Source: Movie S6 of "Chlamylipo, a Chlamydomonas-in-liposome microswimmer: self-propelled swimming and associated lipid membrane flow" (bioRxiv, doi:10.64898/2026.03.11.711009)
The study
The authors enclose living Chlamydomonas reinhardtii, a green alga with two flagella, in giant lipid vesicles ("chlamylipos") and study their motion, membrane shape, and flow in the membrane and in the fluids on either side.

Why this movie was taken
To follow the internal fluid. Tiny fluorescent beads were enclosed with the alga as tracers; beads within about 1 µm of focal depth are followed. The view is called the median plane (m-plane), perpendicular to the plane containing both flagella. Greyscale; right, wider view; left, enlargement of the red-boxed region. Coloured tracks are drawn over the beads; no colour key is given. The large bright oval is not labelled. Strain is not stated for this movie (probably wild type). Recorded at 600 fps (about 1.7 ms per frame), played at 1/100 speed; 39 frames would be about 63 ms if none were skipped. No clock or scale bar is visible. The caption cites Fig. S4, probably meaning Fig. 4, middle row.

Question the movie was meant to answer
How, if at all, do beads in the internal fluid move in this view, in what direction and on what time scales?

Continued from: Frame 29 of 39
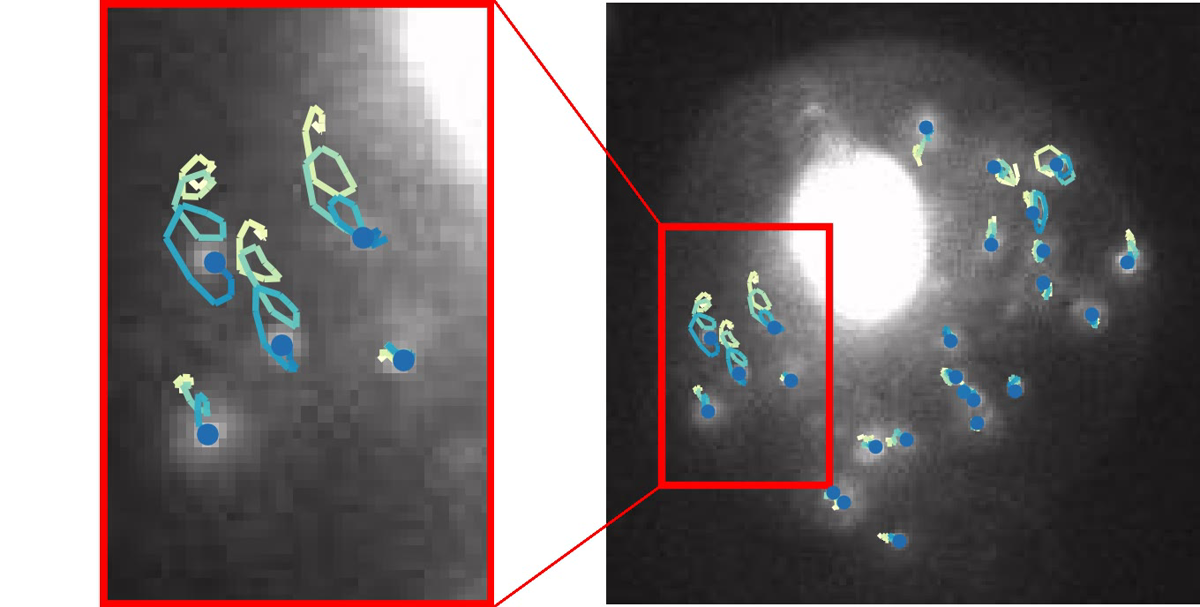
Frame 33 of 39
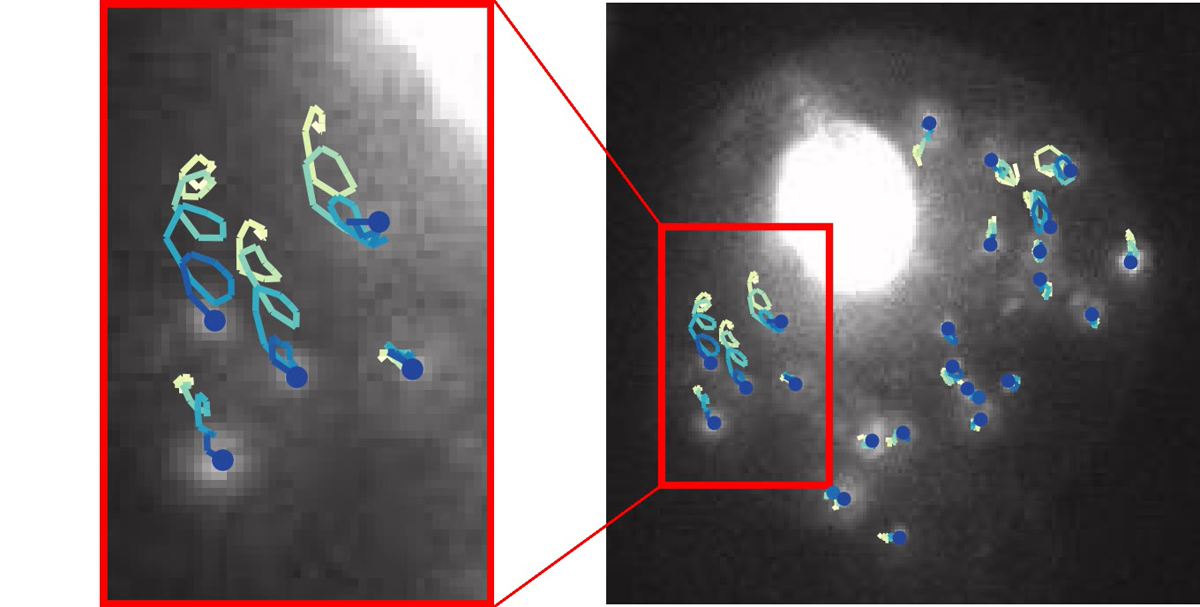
The alga ends its fourth retreat and begins a fifth advance, probably another power stroke, and the enclosed fluid reverses from forward to backward along its flanks. The cell backs away by about 8% of its length in the first 1.7 ms, then advances by about 4%, 12% and 8%, sliding toward the boxed flank. The advance comes about eight frames after the last, so the rhythm holds.

The two outer looping boxed beads swing outward, then run backward and inward, passing their earlier rearmost points. Before reversing they had recovered only part of their last excursion, by roughly a tenth of a cell length less than a full return. That settles the question left open: these beads underwent net backward transport during this cycle, as in the one before.

The open flank drifts in mixed directions. Its clearest looping beads stay near their old loops, but the bead beside the leading end has crept forward by over a tenth of a cell length since the first retreat ended, while the bright bead near the vesicle's side has crept backward about as far. The drift is thus local rather than a shift of the whole vesicle. Several beads behind the cell follow it forward, filling its wake.

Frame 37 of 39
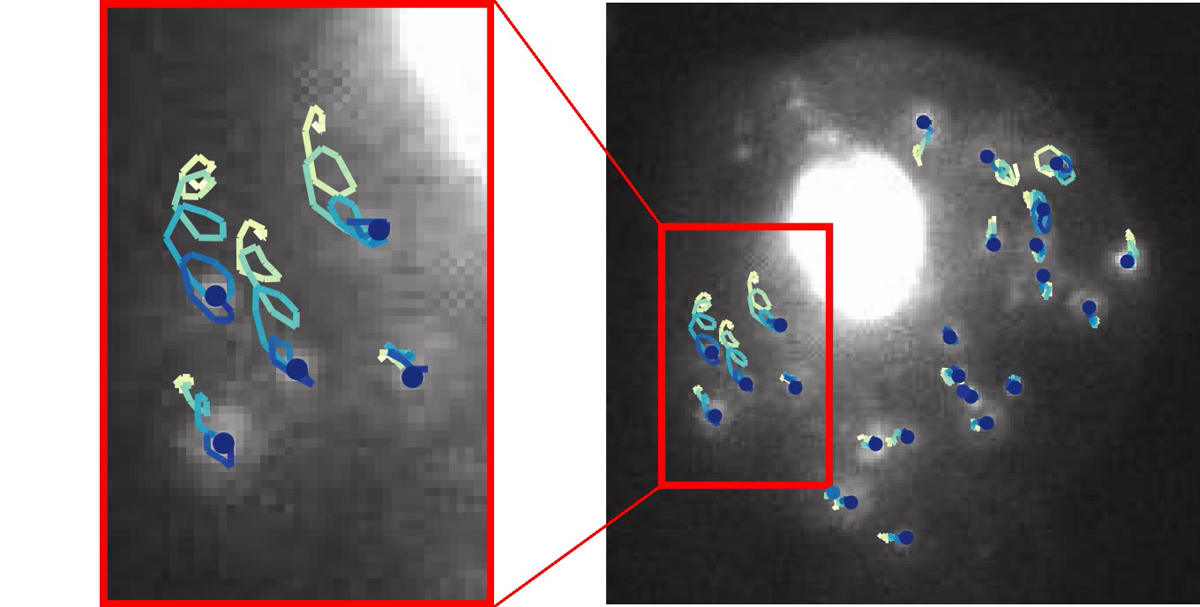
The alga ends its fifth advance and begins a fifth retreat, probably another recovery stroke, so the enclosed fluid again turns forward along both flanks. The cell gains about 3% of its length in the first 1.7 ms, then backs away by about 2%, 7% and 10%, sliding toward the open flank. Five retreats have now begun about 7.7 frames apart on average, keeping the rhythm near 78 Hz.

As the body turns, boxed beads move inward, some also backward; the outer ones then run forward and outward. Their forward motion starts while the body barely retreats and eases as it speeds up, again suggesting that unseen flagella, and not just the moving body, drive this flow. The outer boxed beads are still well behind their earlier loops, but the retreat is unfinished, so this cycle's net transport is undecided.

Open-flank beads mostly run forward, the clearest looping ones staying near old paths, while the bead beside the leading end holds the forward ground it has gained. Several beads behind the cell are pushed away by its rear.

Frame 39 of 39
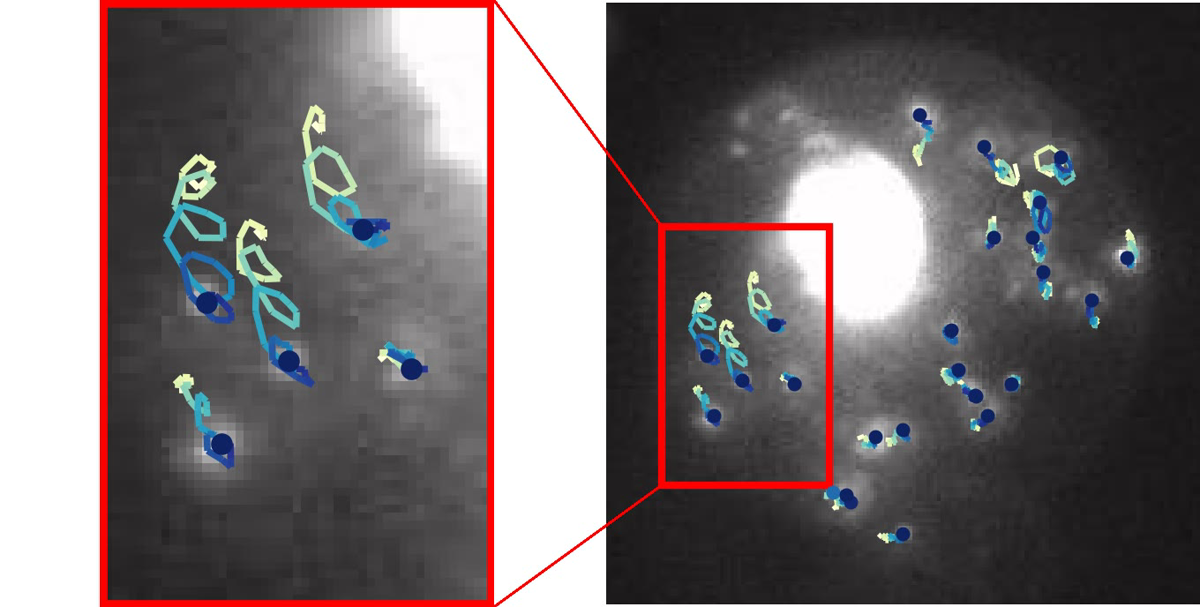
The alga ends its fifth retreat and begins a sixth advance, backing away by about 7% of its length, then advancing 6% and sliding toward the boxed flank. The fluid turns with it: the outermost boxed bead swings outward, then backward, while several beads behind the cell follow it forward. Beads near its leading end on the open flank still run forward, more slowly.

The outermost boxed bead again reverses about a tenth of a cell length short of its last forward turning point, so backward transport continues there. The bead nearest the cell shows little such recent drift.

The full tracks now map the drift: two open-flank beads by the leading end have been carried forward, one near the vesicle's side backward, and several behind the cell toward the open flank. The internal fluid thus loops at each beat while drifting over tens of milliseconds, perhaps as a partial circulation driven by asymmetric strokes or by a beating plane that turns as the cell rolls. With directions this mixed, a single vortex is not established.

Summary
The alga is enclosed with its own fluid, so whatever its unseen flagella do moves both body and fluid. The 39 frames are consecutive frames of the one-second, 600 fps recording of the same vesicle (Movie S8), so the times are firm. The cell alternated advance toward the nearby vesicle wall and retreat. Retreats began near 4, 16, 29, 42 and 55 ms, about every 13 ms (78 Hz). Advances are probably power strokes and retreats recovery strokes; over the full second the vesicle itself creeps the way the cell advances, which supports this.

The fluid switched with the body. During advances, flank beads ran backward while beads behind the cell often followed it; during retreats this reversed. Flank fluid also turned inward late in advances and outward late in retreats, so beads drew loops, not lines. The vesicle outline ahead of the cell flattened on the open-flank side in several advances and rounded again in retreats.

Compared at matching phases, boxed beads near the cell slipped backward by about a tenth of a cell length per beat from the first cycle. The outermost barely slipped until the third advance (about 25 ms), then did so as well. By the last retreat (about 62 ms), the two outer looping beads lay roughly a third of a cell length behind their starts. Two beads near the leading end on the opposite flank had moved forward.

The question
The movie answers clearly, for this cell and plane, that the beads move, and that they do so on two time scales. Within each roughly 13 ms cycle, they loop forward and backward along the cell's long axis, with mirror-image handedness on the two flanks (frames 3–14; frame 9 shows the loops best). Over tens of milliseconds, they also drift: backward on the boxed flank, forward near the leading end on the other, and slightly toward the open flank behind the cell (compare frames 7, 22 and 38). Motion weakens behind the cell. The overall circulation is answered only partly, because bead directions are mixed, five cycles are few, and flow through the plane is unmeasured.

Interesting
First, beads are not locked to the body. The outermost boxed bead starts forward up to about one frame before the body retreats appreciably (frames 26–29), while most open-flank beads trail the body by about 0.6 ms. Flow driven by body motion alone would be in step, so the flagella probably drive part of it directly. I am moderately confident, given shifts of one frame or less; imaging flagella and beads simultaneously would test it.

Second, the drift changes while the rhythm holds. Free-swimming cells turn their beating plane at about 1–3 Hz (PMC7014799), which would be roughly 20–70° in this clip. The frames that follow directly, labelled as the flagellar plane (Movie S7), show the boxed beads running forward instead. The drift is therefore probably a phase of the cell's roll, not a steady vortex. The drift is clear, its cause a guess; longer tracks with cell orientation would decide. The 78 Hz beat, faster than the 49 ± 5 Hz reported in PMC7014799, persists for the whole second and is unexplained; illumination, temperature and confinement are untested.

Third, blurred beads appear ahead of the cell by frame 39, where few were visible at first, and sharp beads sit there in the next frames. They probably arrive from another depth, so fluid likely crosses the plane. Confidence is moderate; three-dimensional bead tracking would decide.

